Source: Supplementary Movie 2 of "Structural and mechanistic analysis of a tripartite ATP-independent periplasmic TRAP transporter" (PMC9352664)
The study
The authors examine HiSiaPQM, a sialic acid transporter from the bacterium Haemophilus influenzae. It has a soluble substrate-binding protein (P-domain) and membrane domains (QM). They study its structure and how its parts come together.

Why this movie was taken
It is part of an in vitro single-molecule assay with purified proteins; no cells are present. QM is placed in a DOPC lipid bilayer on glass, and P-domain labelled with the dye AF647 (white spots) is added in solution. TIRF microscopy excites only a thin layer at the glass. Seven panels, labelled beneath. Top row, wild-type P-domain: QM with sialic acid (Neu5Ac); QM without Neu5Ac; QM with Neu5Ac and unlabelled VHHQM3, an alpaca antibody fragment raised against QM; bilayer without QM, with Neu5Ac. Bottom row, wild-type QM with Neu5Ac and P-domain mutants D58R, S60R and E172R. Exposure was 10 ms per frame; the movie's playback rate is not stated. Scale bar 3 µm.

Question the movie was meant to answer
Does the labelled P-domain appear at the bilayer, how often and for how long, and does this differ between conditions?

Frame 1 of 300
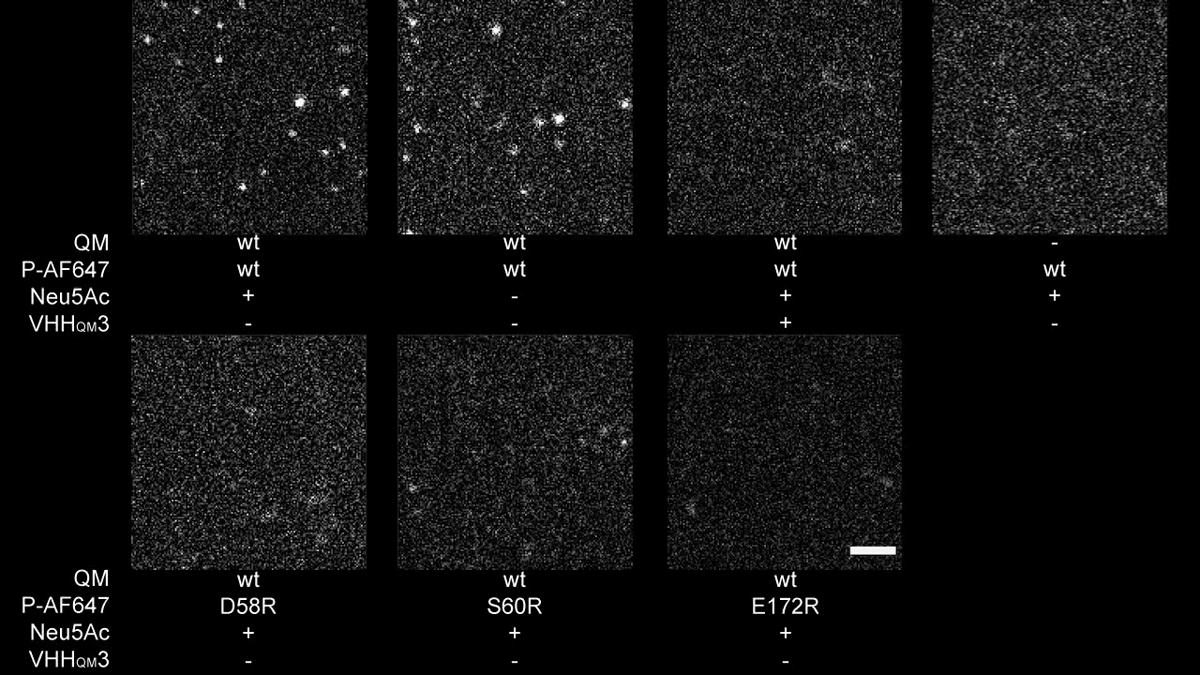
In *Haemophilus influenzae*, the P-domain captures sialic acid (Neu5Ac) in the periplasm and delivers it to QM in the inner membrane. Work on TRAP transporters shows that P closes around its ligand like a flytrap, and that QM then imports the sugar using a sodium gradient rather than ATP [PMC10774421]. The bacterium uses it as food and to cap its surface glycolipids, which helps it evade host immunity.

Here only the docking step is isolated. A free P-domain diffuses too fast to form a sharp spot in 10 ms, so each spot should mark a P-domain held at the bilayer, presumably by QM. The antibody fragment tests whether blocking QM prevents this, and the mutants place a positively charged arginine at possible contact sites on P.

Wild-type P is already at the bilayer in the first frame, with about fifteen to twenty spots both with and without Neu5Ac, so P can apparently associate without its sugar. The bilayer lacking QM and the VHHQM3 panel show only faint, diffuse signals, which supports QM-dependent docking. D58R and E172R show little beyond faint patches; S60R has three compact spots near its edges. One frame cannot show how long P stays, or whether some spots are stuck or clustered protein.

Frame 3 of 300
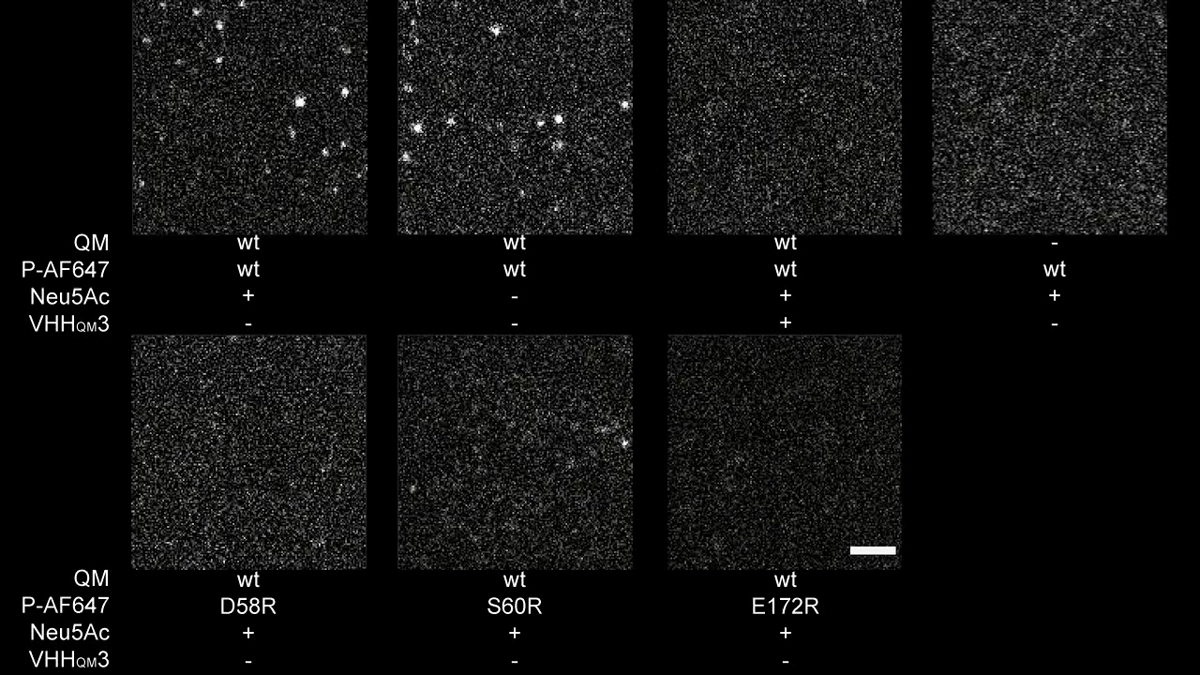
Wild-type P-domain is now splitting into molecules that stay at the bilayer and molecules that come and go. With Neu5Ac, most bright spots hold their places through all three exposures, but one toward the lower edge, present in the first two, is gone by the third. Without Neu5Ac, one spot appears anew and a weak one nearby brightens sharply, so P still seems to arrive without its sugar. A loss could be unbinding from QM, but AF647 blinking or bleaching would look the same. The persistent spots do not move, which suits a docked P: labelled QM is also nearly immobile in the study's companion recording. Stuck protein remains possible.

The weak patches in the controls are not all passing P. With VHHQM3, on E172R and near the edge of the QM-free bilayer, a patch dims but keeps its site through these exposures. They are about twice as broad as docked P, so they may be held slightly out of focus, or moving within the exposure. S60R differs: three compact spots near its edges, two of them neighbours, persist throughout, hinting at real residual binding.

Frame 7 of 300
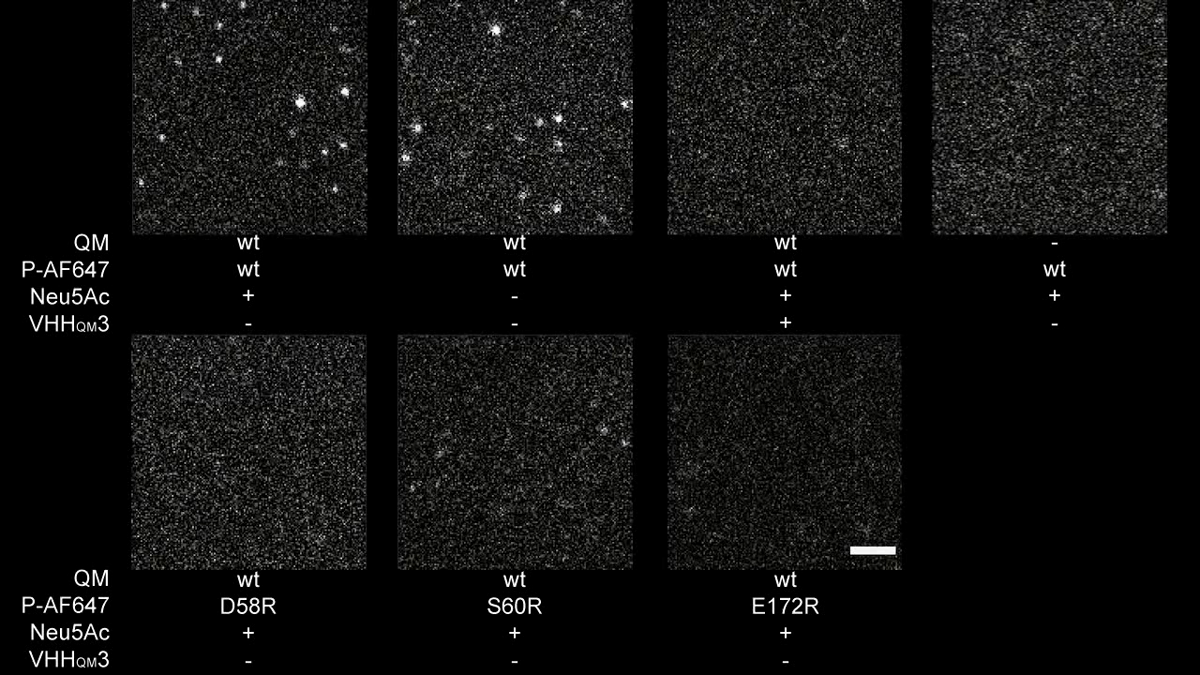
Wild-type P-domain keeps exchanging at the QM bilayer while a stable set stays docked. With Neu5Ac, a P near the right edge, lit for the first four exposures, is lost, while one near the lower edge disappears and another lights up about 1 µm away in the next exposure, by movement or by replacement. A weak P on the left goes dark for a single exposure and is back at its site in the current frame, as a blinking dye would be. Without Neu5Ac, one clear spot vanishes between consecutive exposures, as expected for one molecule unbinding or its dye switching off, while a weak spot nearer the lower edge brightens and persists. Apo P can therefore apparently stay as well as arrive. Many bright spots in both panels have stayed in place since the start, so these P-domains stay for at least several exposures.

S60R now looks like an infrequent binder rather than a fleeting one: its neighbouring pair and the spot across the panel are lit in every exposure so far. D58R stays nearly empty. With VHHQM3, on E172R and without QM, a weak broad patch keeps its site, so slow nonspecific attachment, or incomplete blocking with VHHQM3, cannot be excluded.

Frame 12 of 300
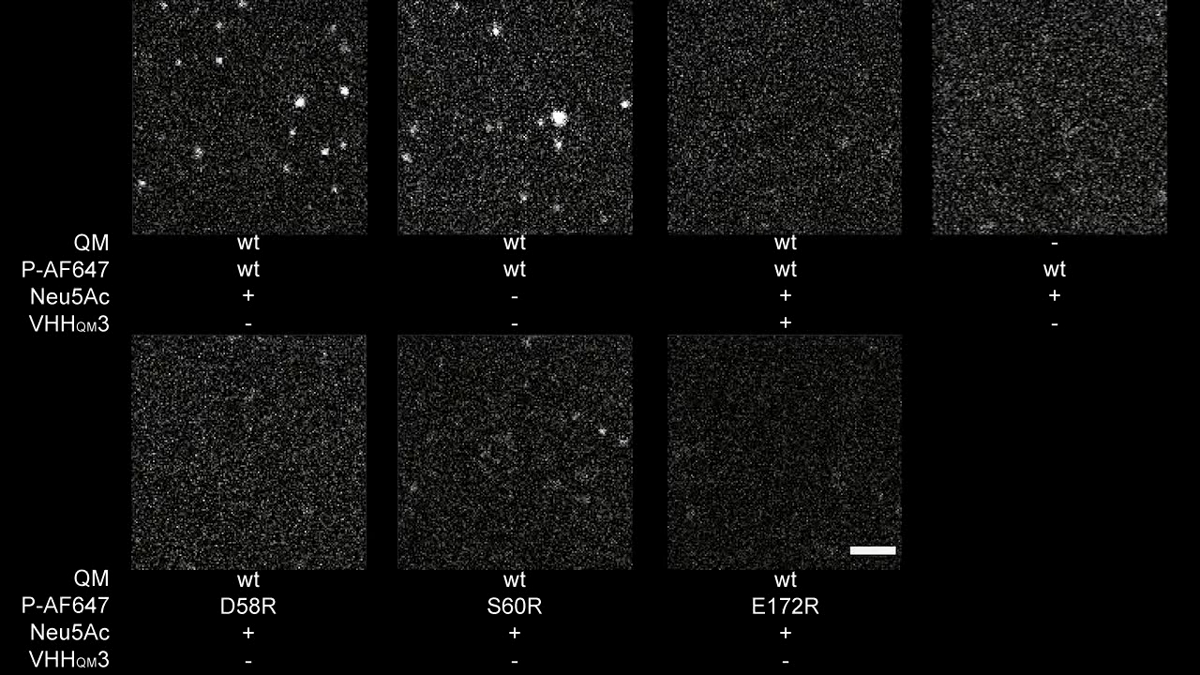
Wild-type P-domain makes brief visits to the QM bilayer while the docked set holds. With Neu5Ac, P lights up at two places left of centre for about two exposures each and at a third for one, and a further molecule has arrived by the current frame. These fit short contacts of 10–20 ms, though dye blinking could contribute.

Without Neu5Ac, the brightest docked site abruptly roughly doubles for the last two exposures. The display saturates there, but the added signal is at least that of one or two ordinary P-domains, so one or a few labelled P have probably landed on or beside it; it cannot be counted securely as one binding event. The bright spot near the upper edge dims by about a quarter for four exposures without disappearing; fluctuating emission or one dye of several would explain that. Another near the lower edge fades.

S60R retains its neighbouring pair and the P-domain across the panel, all lit since the start, so its few attachments are not obviously short. D58R shows no compact spots. Weak broad patches keep their sites with VHHQM3, on E172R and without QM, so this kind of signal does not need accessible QM.

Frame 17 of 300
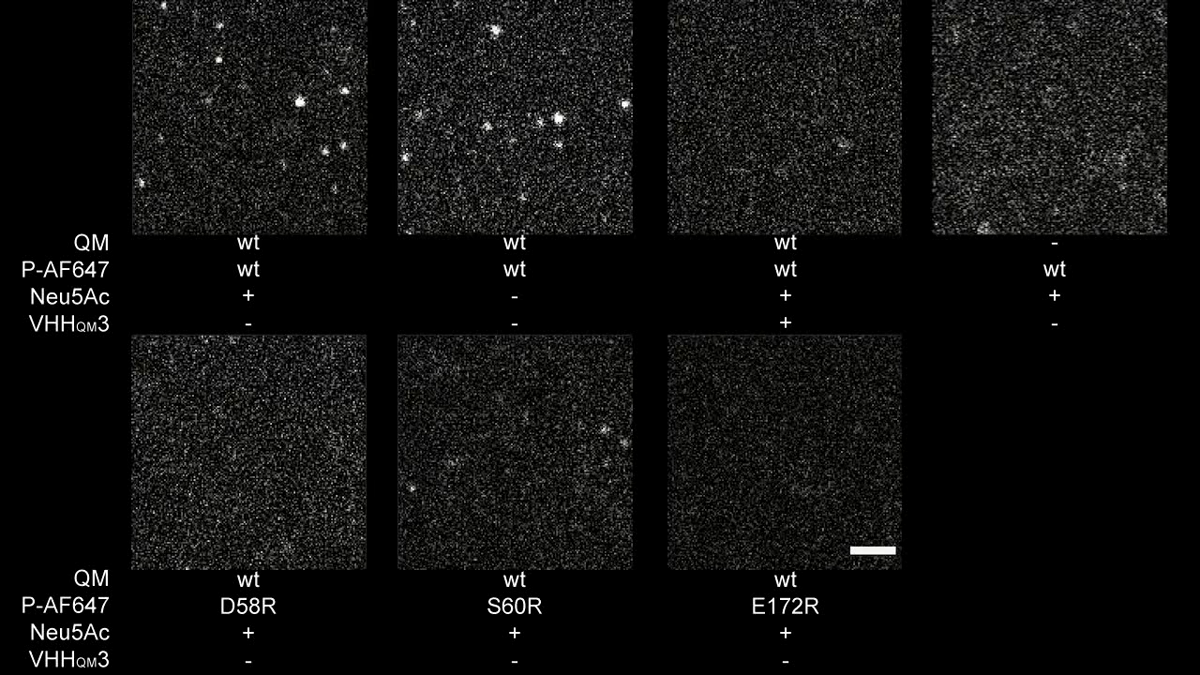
Wild-type P-domain leaves the QM bilayer faster than it arrives over these exposures when Neu5Ac is present. The last exposures' newcomer, a long-held P at the upper edge and one right of centre go dark one after another, and the upper-left P drops to less than half its brightness, while the brightest sites hold. One P docks left of centre, at a site visited a few exposures earlier. Unbinding and dye loss would look alike, so this is not yet a dwell time.

Without Neu5Ac, the outsized site drops in one step to about its earlier level after a burst of three exposures. Loss of one or a few transient P, by unbinding or dye switching, would explain this, leaving the long-held P beneath. To one side, a weak signal strengthens and persists, so apo P still seems to associate and stay.

S60R keeps its pair and the spot across the panel, which fluctuates but never goes dark. With VHHQM3, a broad patch stays in one place throughout, so blocking may be incomplete; but equally weak patches hold their places without QM, so the site need not involve QM. D58R shows no compact spots, and E172R only its faint fixed patch.

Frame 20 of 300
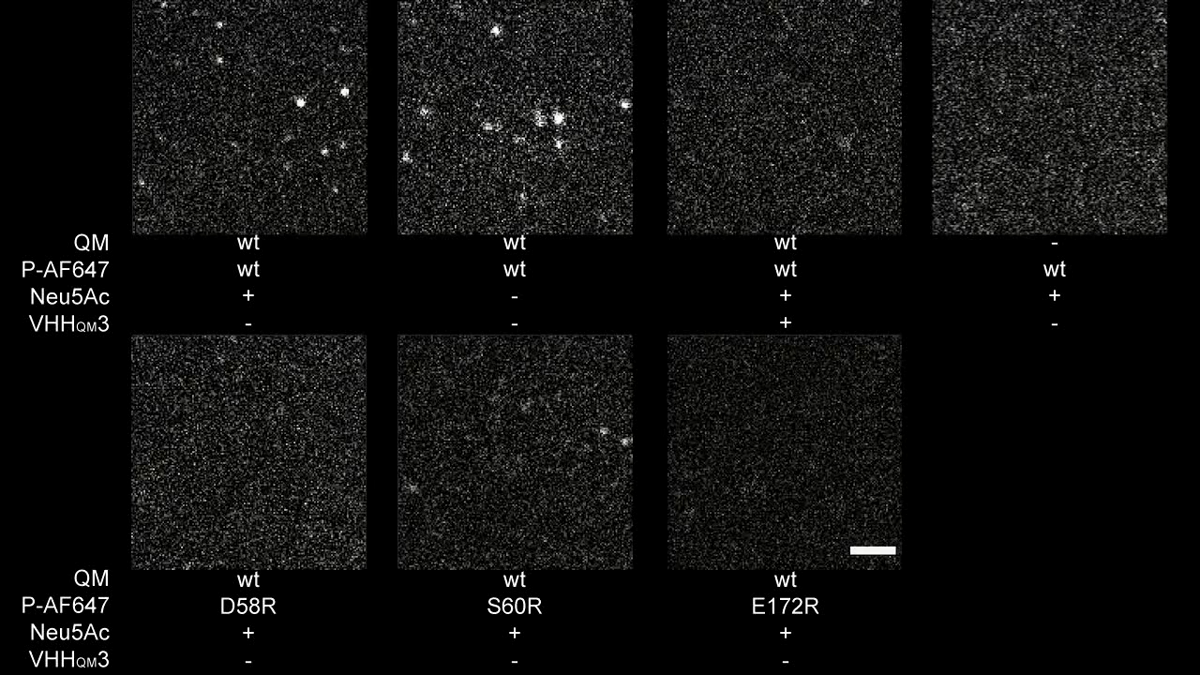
Wild-type P-domain mostly stays docked over these exposures, and its signal changes strength more than its position. With Neu5Ac, P near the right edge brightens slightly, while several others, including the one at the left edge, dim without vanishing; the one right of centre stays dark. A single dye leaving would extinguish its spot, so partial dimming more likely reflects fluctuating dye emission, few photons per 10 ms, or bleaching of one dye among several. Most sites hold, so the earlier run of departures may have been chance in a small sample.

Without Neu5Ac, P directly below the brightest site strengthens, and two neighbouring signals spread or split into close pairs. Either a second apo P has docked nearby, or a QM-bound P is moving slightly in the bilayer during the exposure.

S60R keeps its pair and its third spot, with only small fluctuations. The broad VHHQM3 patch stays in place, but so do weak patches near the edges of the QM-free bilayer, so its persistence alone does not show incomplete blocking. D58R shows no compact spots; E172R has only its faint fixed patch.

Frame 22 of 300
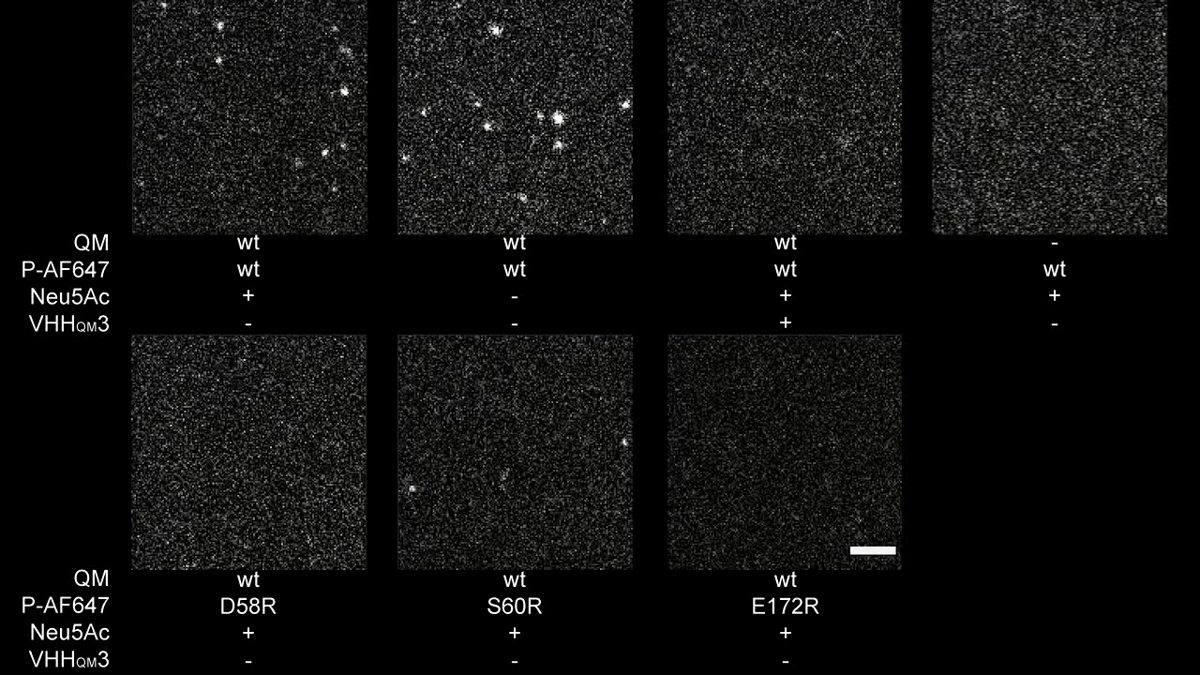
Wild-type P-domain both leaves and briefly visits the QM bilayer over these exposures. With Neu5Ac, one of the two brightest docked molecules, steady in its place until now, is gone within one exposure, as expected for unbinding or for its dye bleaching or switching off. Another P appears mid-panel for a single exposure and vanishes, so some contacts may last only about 10 ms, although a blink would look the same.

Without Neu5Ac, a new P appears and stays for two exposures. One spread signal beside it tightens into a compact spot, favouring small movements of one P, or a passing neighbour, over a lasting second docking as I suggested earlier. The P near the lower edge disappears for one exposure and returns to the same site, which fits blinking better than unbinding and rapid replacement.

S60R loses the inner member of its pair in one step after about 20 exposures, while its opposite spot brightens. The VHHQM3 patch stays in place but broad; E172R and the QM-free bilayer likewise have only weak fixed patches, and D58R shows no compact spot.

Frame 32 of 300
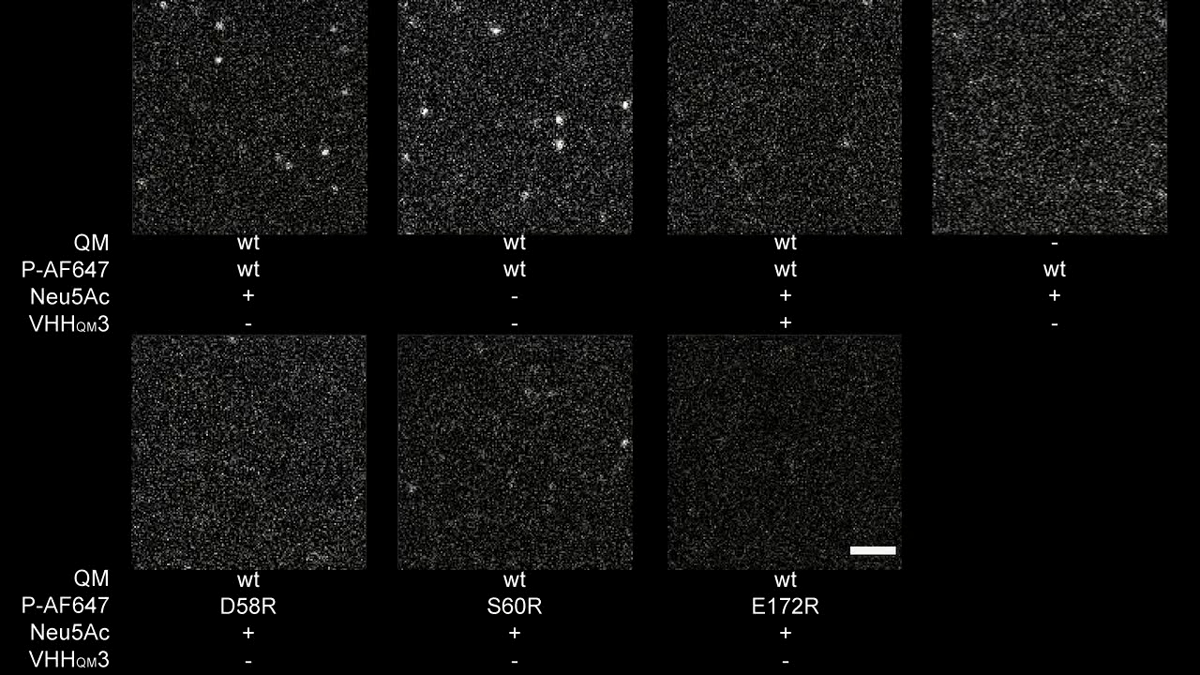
Wild-type P-domain shows a more complete docking visit at the QM bilayer. With Neu5Ac, a P appears beside a long-held one, stays in place for about seven exposures and is gone by the end. That is probably binding followed by unbinding, lasting some 70 ms at 10 ms each, though dye switching could set either end. Two others mid-panel are briefer visits, of about two exposures. The P near the right edge dims to little more than half its signal, while the upper-left pair remains, its upper member nearly dark for one exposure before returning, as a blink would.

Without Neu5Ac, two mid-panel apo P-domains are lost one after the other and stay gone. The brightest site drops to about its neighbour's level and holds there, so it probably carried several active dyes.

S60R keeps its edge spot without interruption; its opposite spot almost disappears for a single exposure and recovers in place, again a blink rather than departure. The broad VHHQM3 patch stays near its site, favouring weak residual or nonspecific attachment over passing P. D58R shows only fleeting signals, and E172R its faint fixed patch.

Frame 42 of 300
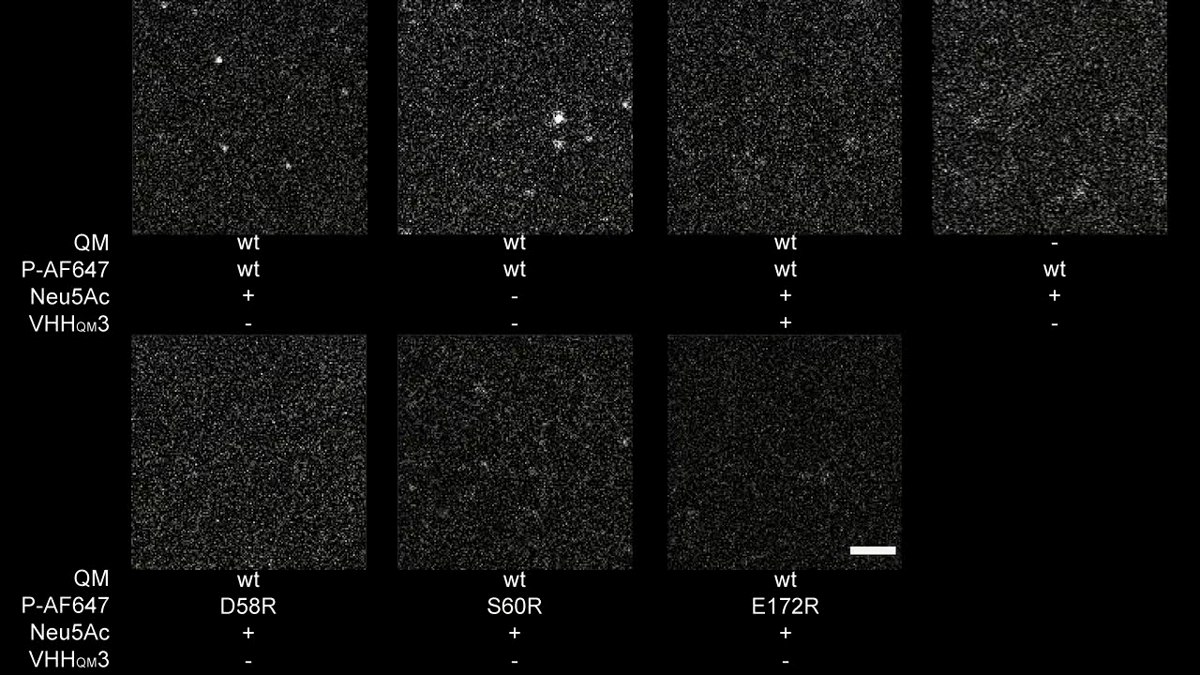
Wild-type P-domain loses several long-held molecules from the QM bilayer faster than visible docking replaces them. With Neu5Ac, the upper member of the upper-left pair disappears midway and stays dark, too long for the brief blink seen before. A P near the lower right brightens, then fades over several exposures, while its bright neighbour vanishes in one step near the end. Only one clear new P appears, mid-panel. Unbinding and bleaching could both contribute.

Without Neu5Ac, two steady P-domains, near the upper edge and on the left, dim together and are gone by the end, perhaps by chance. The brightest site surges for one exposure, falls back, then surges again, so its earlier drop need not have been permanent dye loss; fluctuating dyes or transient extra P beside it also fit.

S60R's edge spot weakens but stays in place, and its opposite spot briefly strengthens, then fades. The VHHQM3 patch is still broad and weak, unlike the compact spots of docked P, making firm residual docking less convincing. E172R and the QM-free bilayer show only similar weak patches, and D58R no compact spot.

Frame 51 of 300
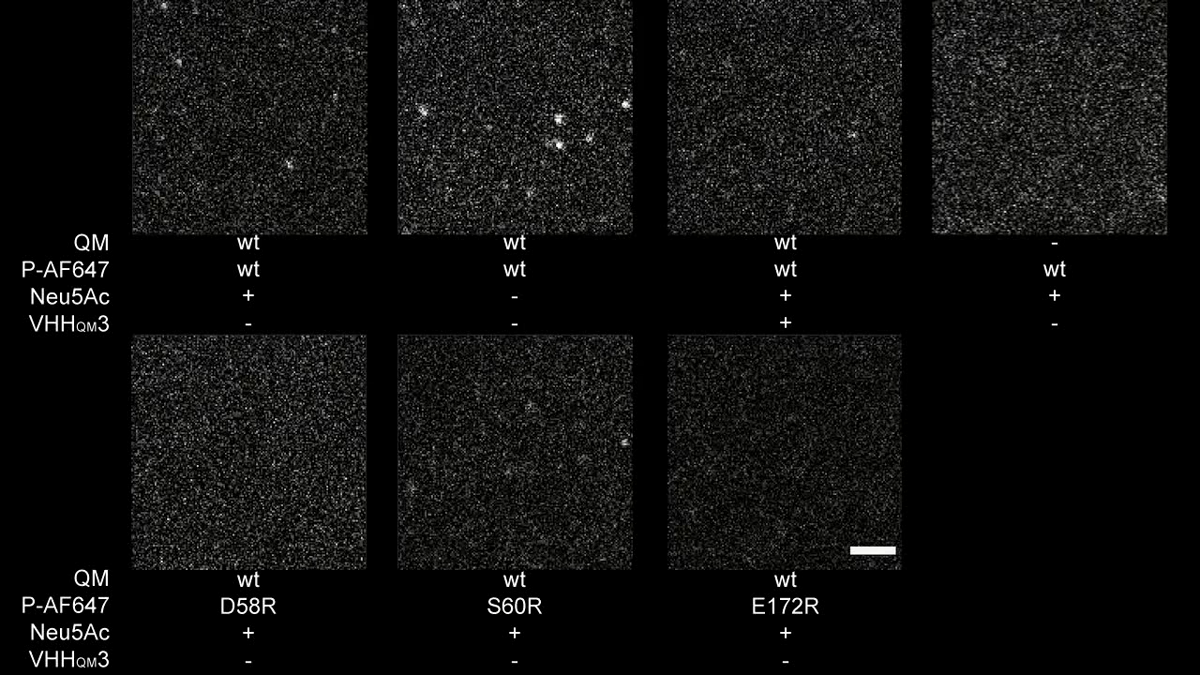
Wild-type P-domain keeps exchanging at the QM bilayer. With Neu5Ac, the brightest remaining upper-left P is lost early in the interval. Soon after, another further left, lit since the start but dim for some 30 exposures, recovers its brightness at the same site. The two sites lie more than 2 µm apart, so the first is a separate loss and the second probably a dye regaining emission rather than a new docking. The P near the lower right nearly disappears, then returns in place, as a blinking dye would.

Without Neu5Ac, an apo P reappears on the left at the site where one went dark about three exposures earlier, so that loss was probably dye switching, or rapid rebinding to one QM. The brightest site falls back from its surge. Its lower neighbour goes nearly dark for two exposures and returns; later both dim together for one exposure and recover, which suggests a dye or optical fluctuation rather than paired unbinding.

S60R keeps its edge spot. The VHHQM3 patch persists and brightens but stays broad, so slow residual or nonspecific attachment remains possible. D58R shows no lasting signal; E172R and the QM-free bilayer have only weak fixed patches.

